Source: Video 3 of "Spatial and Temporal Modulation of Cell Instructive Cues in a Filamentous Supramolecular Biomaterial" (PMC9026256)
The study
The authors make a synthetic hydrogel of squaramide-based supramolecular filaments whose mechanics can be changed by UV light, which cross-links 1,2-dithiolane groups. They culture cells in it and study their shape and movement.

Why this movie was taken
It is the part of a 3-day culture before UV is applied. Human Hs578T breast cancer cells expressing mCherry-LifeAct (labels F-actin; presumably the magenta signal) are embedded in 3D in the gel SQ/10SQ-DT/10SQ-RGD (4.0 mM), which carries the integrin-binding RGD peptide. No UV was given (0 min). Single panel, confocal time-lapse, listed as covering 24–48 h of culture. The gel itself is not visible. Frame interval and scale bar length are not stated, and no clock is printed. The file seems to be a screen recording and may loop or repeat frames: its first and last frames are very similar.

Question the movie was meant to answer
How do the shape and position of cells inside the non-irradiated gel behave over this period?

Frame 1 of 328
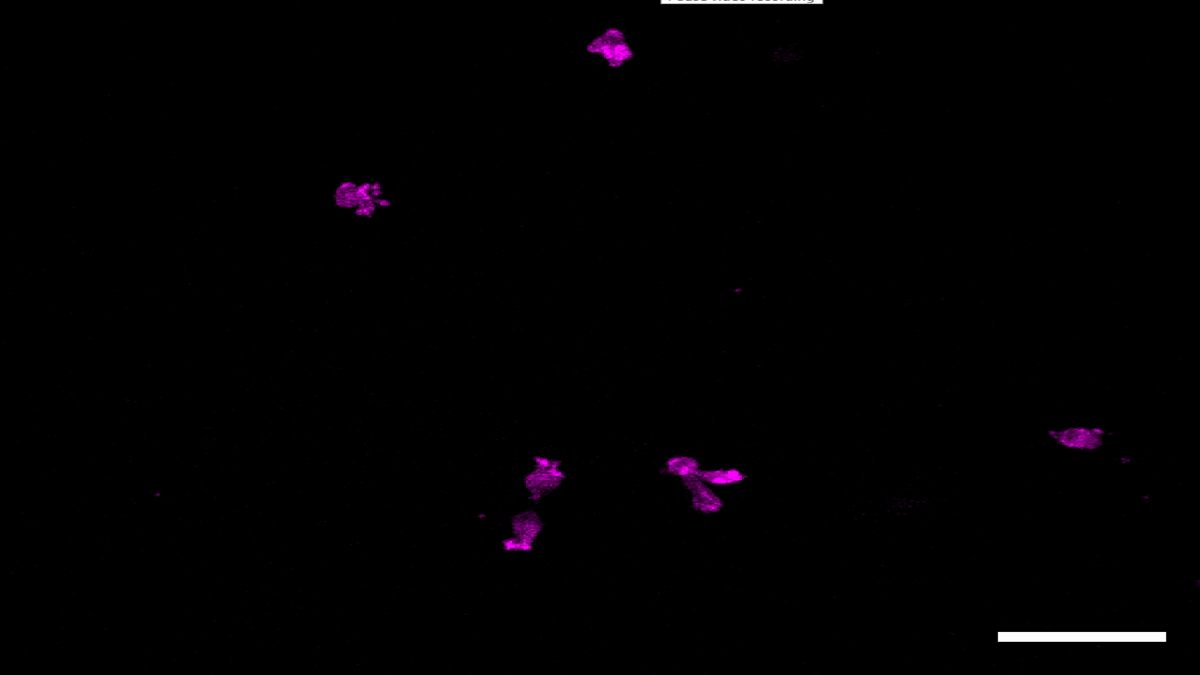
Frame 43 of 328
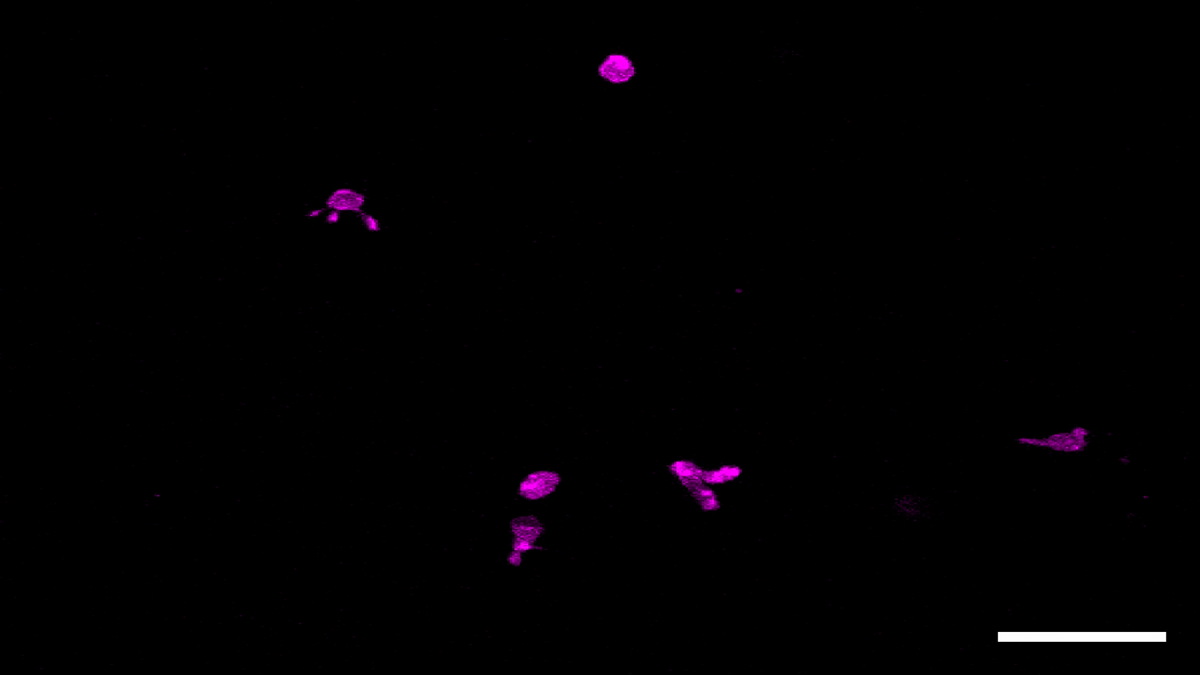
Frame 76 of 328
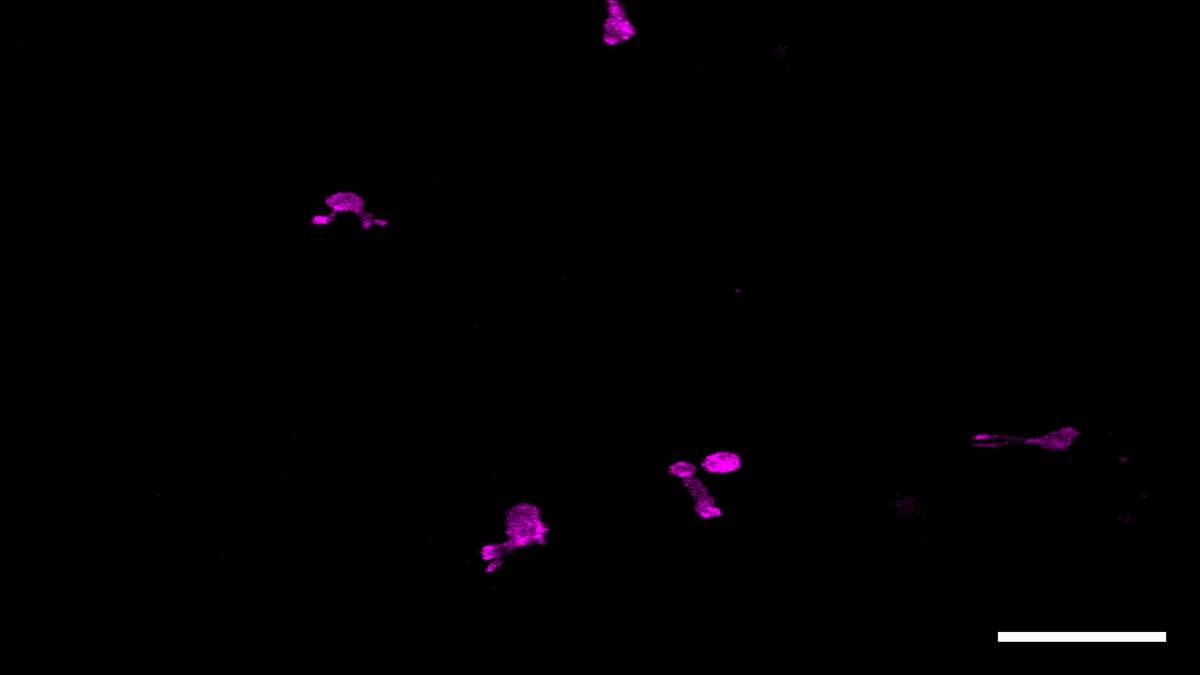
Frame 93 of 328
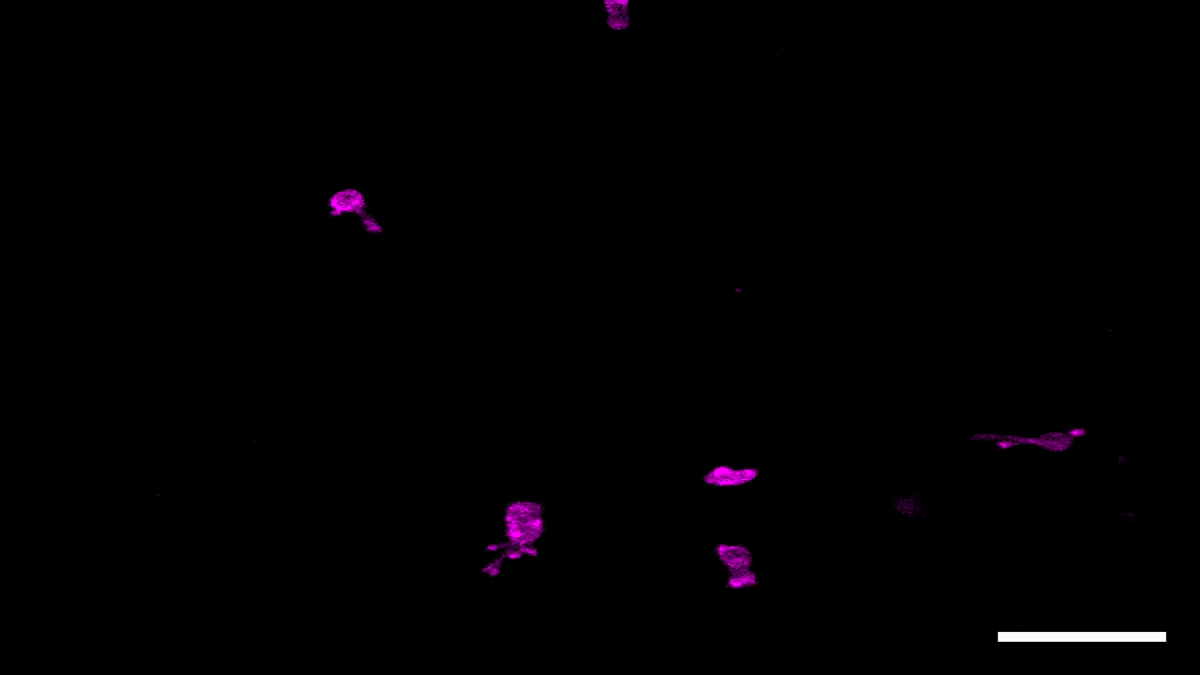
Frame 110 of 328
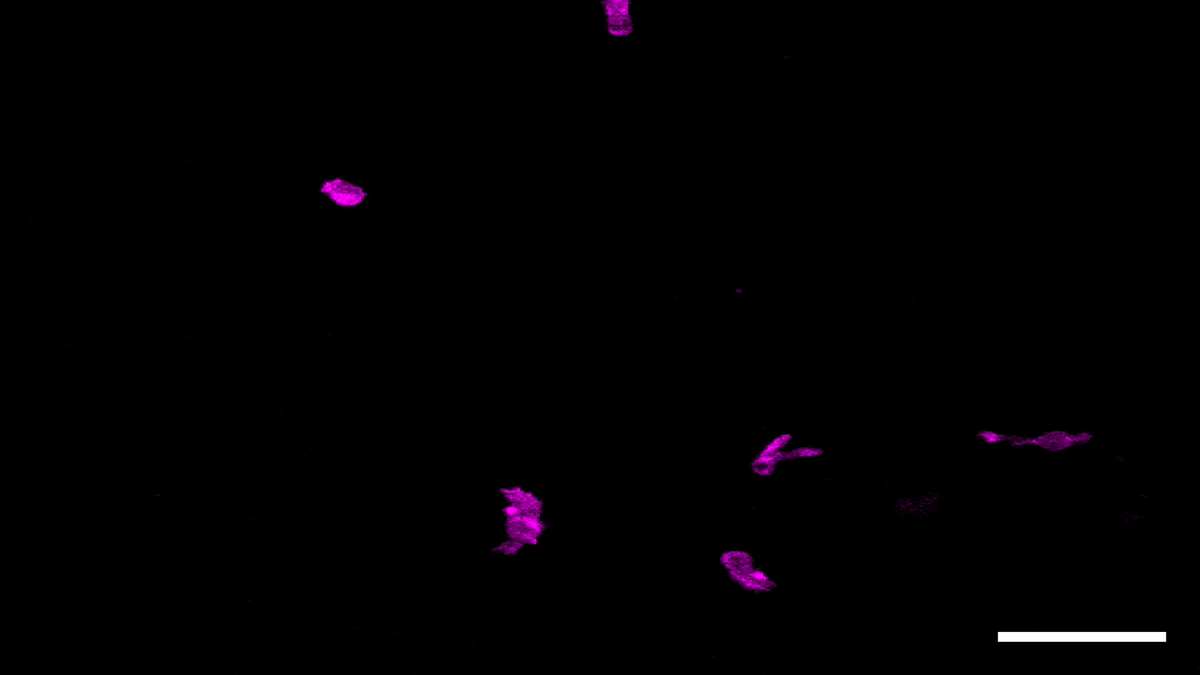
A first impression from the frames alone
A cell leaves its site, returns by much the same route and settles into nearly its original two-lobed outline. In frames 1-76 this cell has an upper knob joined to a lower lobe. It leaves by frame 94, then works in place over two cell widths away until about frame 234. It comes back through nearly the same intermediate positions (frames 243-262 against 85-93). From frame 281 to 326 it is again two-lobed. Its upper lobe lies within a small fraction of a cell width of the original knob, and an actin-tipped bud points into the space its neighbour once filled. The notes report the return but not the match in shape and route. The frames show the match. The inference is that the unirradiated gel keeps a cavity and track long after the cell leaves, and that the persistent waist is moulded by this cavity rather than by division. This would be a second cell reusing a site, independent of the former V-shaped cell. It would also mean that a non-covalent filament gel does not fully heal over these times. Chance, a retained tail or ligand deposited by the cell could also explain it.

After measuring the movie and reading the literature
Cell backtracks through its own gel channel
One breast cancer cell in a soft synthetic gel left its place, stayed away about half a day and came back through space it had already used, probably because the gel keeps the hole and tunnel the cell made, as the authors' own bright-field pictures already show.

What cannot be settled comes first. The gel is invisible, the images are maximum projections, and no labelled gel, 3D stack or matrix stain is available, so an open cavity is inferred and not seen here. The claim rests on one cell of seven.

That cell's journey is secure. Frames 1-326 are a single pass of 263 unique frames, with 2 px drift or less. After parting from its neighbour the cell moves about 109 px, three to four cell widths, and leaves its former outline fully empty for 139 unique frames, about 11-12 h if imaged every 5 min.

It comes back through used space. Of the returning cell, 79% lies in space it had itself swept on the way out; turning that space 10 degrees cuts this to 26-43%, and 45 degrees to zero. The centroid path matches to 2.7 px, but a straight line does as well, so that alone proves little. The upper knob refits to 2.4 px with 0.76 overlap. The whole outline does not refit closely: 0.47 overlap, better than shifted or rotated copies, but well below the 0.72-0.77 within each period, and a rotated copy fits the still earlier trio outline better. The lower lobe settles higher. 'Nearly its original outline' is too strong; 'back in the old place, with one lobe reset' is what is seen.

The best explanation is a plastically opened cavity and channel that did not close. No tail signal is left behind, and nothing suggests division. Deposited ligand could contribute. Two other cells re-filled vacated places after shorter gaps, but one of these then left for new ground, so return is not a rule. After UV the same cell stays at this site, which is not a second return.

The paper already contains the main idea. Fig. 4E and S28A-C show empty cavities behind cells in this unirradiated gel, one beside a waisted two-lobed cell. The text says that cells can backtrack through channels made in the first 48 h, and Fig. 5B plots tracks that double back. S26, S29 and the tables add no return analysis. The nearest other paper opened, PMC6175826, shows lasting channels in plastic gels; PMC8257581 shows return over footprints in 2D.

What is left is one timed example, suggesting that a chamber lasts about half a day. It deserves a low score unless many cells are tracked with labelled gel.

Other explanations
Deposited ligand (footprint) rather than an open hole: about 10%, possibly acting together with it; known on 2D patterns (PMC8257581); not separable here.
Chance reversal on a nearly straight line: about 5%; area rotation and shift nulls argue against, but with one cell, and the centroid path alone cannot exclude it.
Retained tail or thread: about 4%; vacated knob signal 0.03-0.05 in frames 101-235, not above local background 0.05-0.06, against 128-156 when occupied; a thread below the display threshold is possible.
Different depth in projection: about 1% as a full account; cannot be tested, as no stack is supplied.
Loop, repeated frames, drift or splice: excluded for frames 1-326.
Mistaken identity: excluded, the neighbour is tracked elsewhere at the same times.
Division as cause of the two lobes: no support; one object before and after, area 1191 and 1346 px, still one object in the next movie.

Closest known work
PMC9026256 (source, opened): lasting cavities and backtracking in this same gel; lacks a timed single-cell return. PMC6175826 (opened, passages read), the nearest other paper: cancer cells in high-plasticity gels open lasting channels without proteases, still there 3 h after cell lysis; differs in material, and I saw no passage on a cell returning to its old chamber. PMC8257581 (opened, passages read): cells return over their own long-lived footprints; differs in being MDCK on 1D/2D patterns. PMC10980809, PMC9110550 and PMC11632650: search hits only, not opened. Left as new: one timed example with a measured refit of one lobe.

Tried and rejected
Centroid path as proof of route re-use: a straight chord fits as well. Whole-shape refit: weak, and a rotated copy fits the trio outline better. Swept area including the neighbour's space flatters the result: 90% falls to 79% with own space and later frames only. Speed as evidence of an open channel: outward and return legs are similar (6.3 against 6.7 and 8.9). A field-wide rule of return: 1 of 7 cells after a long absence, and the neighbour went to new ground. The field-wide 45% re-occupation includes edge flicker and protrusions. The 0-24 h movies as controls: not matched. Residual tail: none found. First crops missed the site and were redone. Micrometres not given; scale bar unlabelled.

